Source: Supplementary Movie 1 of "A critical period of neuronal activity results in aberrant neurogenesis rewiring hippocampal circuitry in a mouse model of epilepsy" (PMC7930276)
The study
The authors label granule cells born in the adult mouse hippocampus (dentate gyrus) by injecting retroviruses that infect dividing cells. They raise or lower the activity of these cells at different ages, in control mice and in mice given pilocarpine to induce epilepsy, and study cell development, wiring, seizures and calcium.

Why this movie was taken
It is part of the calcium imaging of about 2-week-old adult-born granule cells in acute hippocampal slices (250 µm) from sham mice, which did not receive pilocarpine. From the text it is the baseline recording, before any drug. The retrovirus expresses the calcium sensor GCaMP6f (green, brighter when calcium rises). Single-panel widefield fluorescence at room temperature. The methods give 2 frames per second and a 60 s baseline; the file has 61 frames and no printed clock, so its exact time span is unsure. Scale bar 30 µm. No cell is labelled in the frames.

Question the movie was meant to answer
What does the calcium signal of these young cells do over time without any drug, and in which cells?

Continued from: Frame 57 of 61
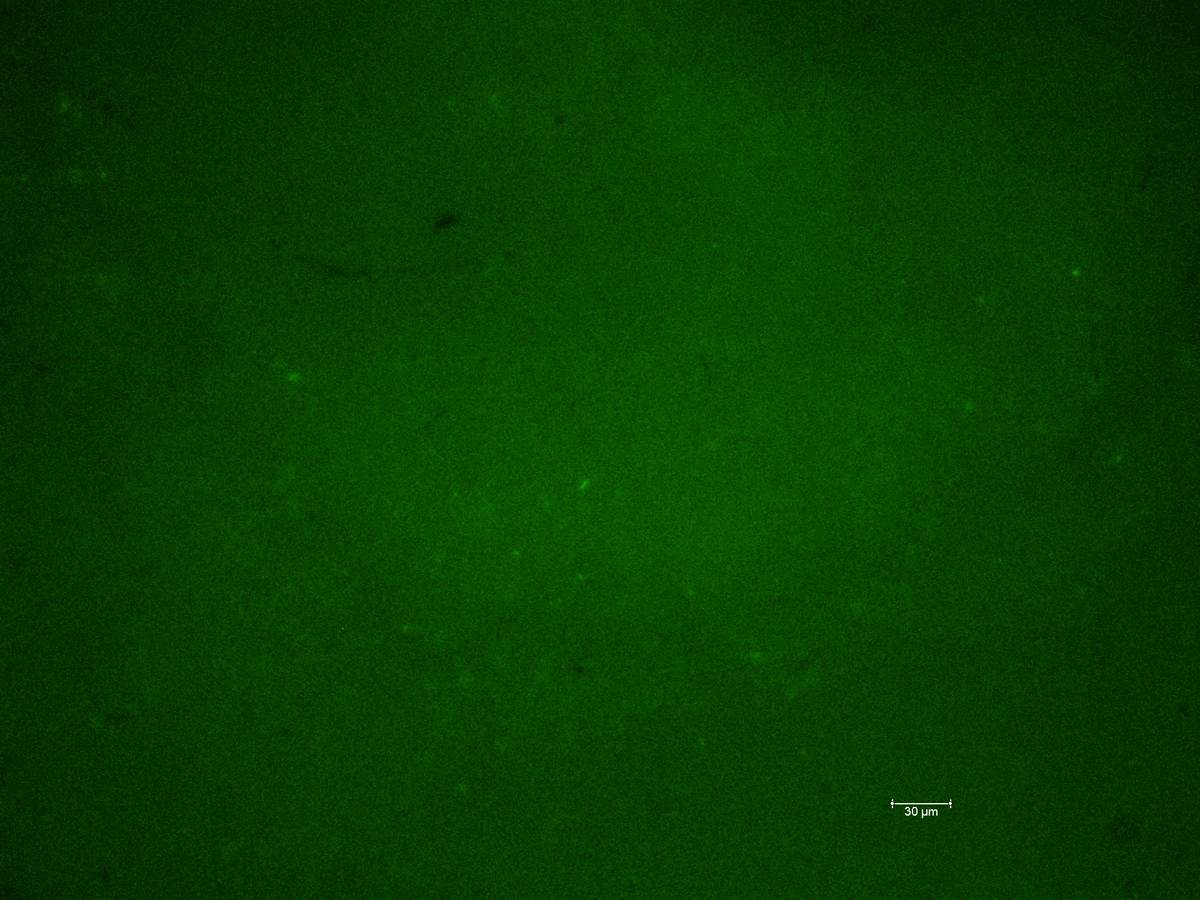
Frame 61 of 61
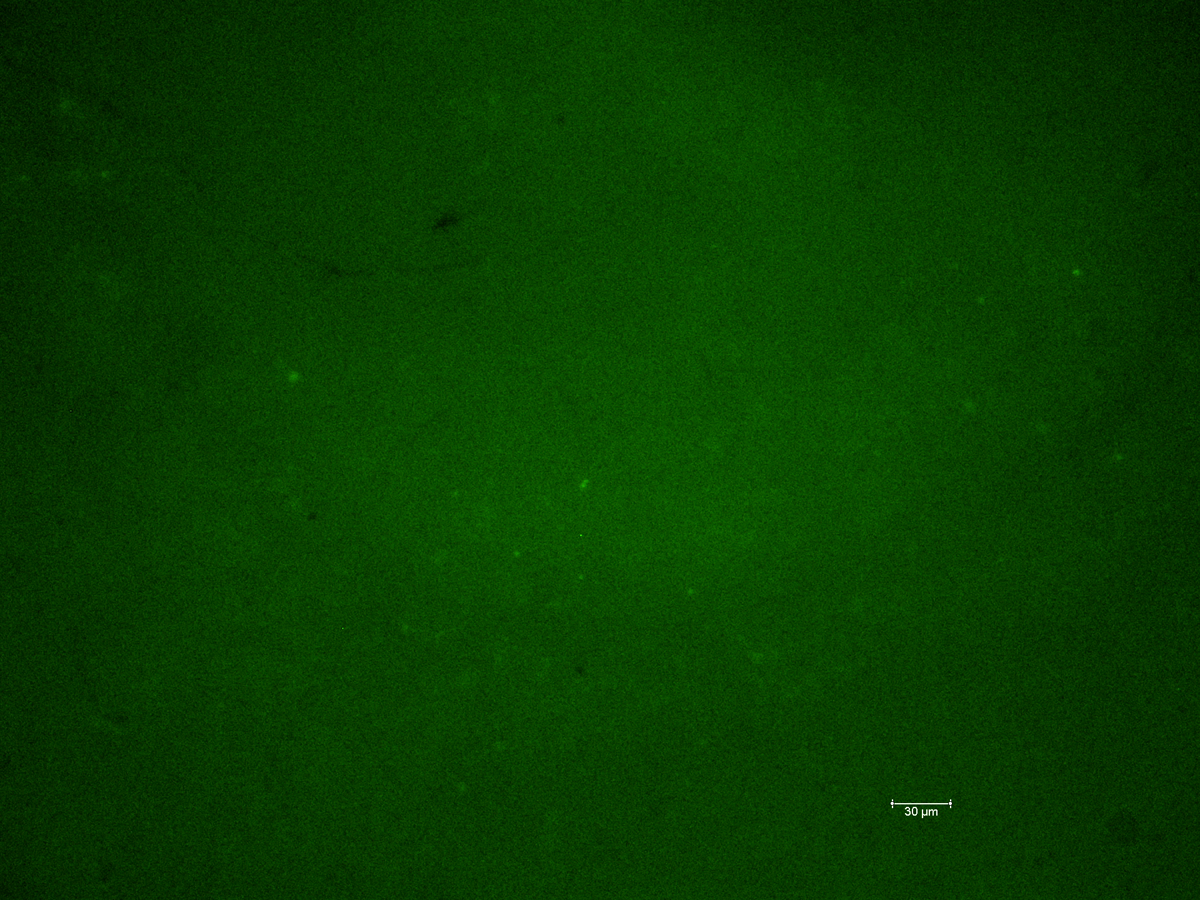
The young granule cell rests again after its third active period, and the recording ends before another rise. From frame 57 to 61 its soma and process stay within the flicker of the quiet periods. A faint patch beside it, about 13 µm away on the side opposite the process, is a separate dim structure present since the start, and it does not follow the cell's transients. Only nine frames have passed since the last rise at frame 52, fewer than the 14 to 15 that came before each of the later groups, so this silence does not test the suggested rhythm.

Over the whole baseline, one labelled cell shows clear, repeated calcium rises without any drug, in three active periods that each return to near rest. The steady spots never behave this way. Spontaneous activity here is therefore sparse and uncoordinated, at least among cells bright enough to detect. Intrinsic excitability, depolarizing GABA or glutamate could each drive it; separating them would need receptor blockers or electrical recording.

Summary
Granule cells born in the adult dentate gyrus about two weeks earlier carry GCaMP6f, so depolarization that lets calcium in should brighten them. From other work, at 10–12 days GABA input is depolarizing and AMPA-type glutamate transmission is not yet established [PMC3539683]. In this drug-free slice, one labelled cell, presumably a young granule cell, was repeatedly active. Times below span 0.5–1 s per frame, because the frame rate is uncertain.

The cell first clearly brightened at frame 6 (2.5–5 s), rose again at frames 9 and 14, and was back at rest by about frame 20 (9.5–19 s). A faint, falling signal in frames 1–3 is probably the tail of an event before the recording. After a pause, soma and process lit up at frame 29 (14–28 s), rose again at frames 31, 33 and 35, and cleared by about frame 41 (20–40 s). The last three of these peaks were equally high. A third period stirred at frame 49 (24–48 s), rose at frames 50 and 52, and had faded by about frame 56 (27.5–55 s). Rises took one to two frames. The soma fell with a time constant of about two frames (1–2 s) after single events and bursts alike, which fits brief calcium entry followed by clearance that did not fail under the larger load. The other spots stayed nearly steady.

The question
The movie answers this partly. Without drug, calcium in one young cell rises and falls repeatedly, in three active periods that each return to near rest. Frames 6, 9, 14, 29, 31, 33, 35, 49–50 and 52 show the rises; frames 20–28, 41–48 and 56–61 show the recoveries. No other labelled cell clearly takes part, so the visible activity is sparse and uncoordinated. The movie does not show what drives it, and without a marker independent of calcium it cannot show how many labelled cells stayed silent. One slice also cannot say how typical this is. Cell identity and age come from the labelling method, not the images.

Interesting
1. The groups' first rises are 20–23 frames apart (10–23 s), and each later group began 14–15 frames after the last rise before it. This could be a slow intrinsic rhythm or recurring network input. In younger, 8-day-old rat granule cells, intrinsic membrane-potential oscillations raise calcium through T-type channels coupled to BK channels [PMC7084234], so an intrinsic source is plausible. Confidence is low, with only two intervals and a first group that may have begun before the recording. Longer recordings with GABA and glutamate receptor blockers, then cell-attached recording, would test it.

2. The process brightens with the soma but falls about twice as fast, with a time constant near one frame against about two, after four separate events. Calcium probably enters the whole cell and clears faster from the thin neurite. The faster fall is fairly certain, because it is a rate and not just a dim signal lost in noise; its cause is not. GCaMP6f unbinds with a half-time near 0.3 s at 20 °C [PMC5138832], so the process may approach the limit of the sensor and frame rate. Faster imaging with a lower-affinity indicator would test it.

3. The active cell is almost invisible at rest, while the steady spots never flash. In the companion Supplementary Movie 2, which shows what appears to be the same cell at twice the magnification, it starts dark and then stays bright, while the steady spot beside it again does not change. A dark cell here can therefore be alive and responsive, silent young cells may go uncounted, and some steady spots may not be living cells. The dim rest is clear; the undercount is probable. Co-expressing a calcium-independent red marker and ending with high potassium would reveal silent but responsive cells.

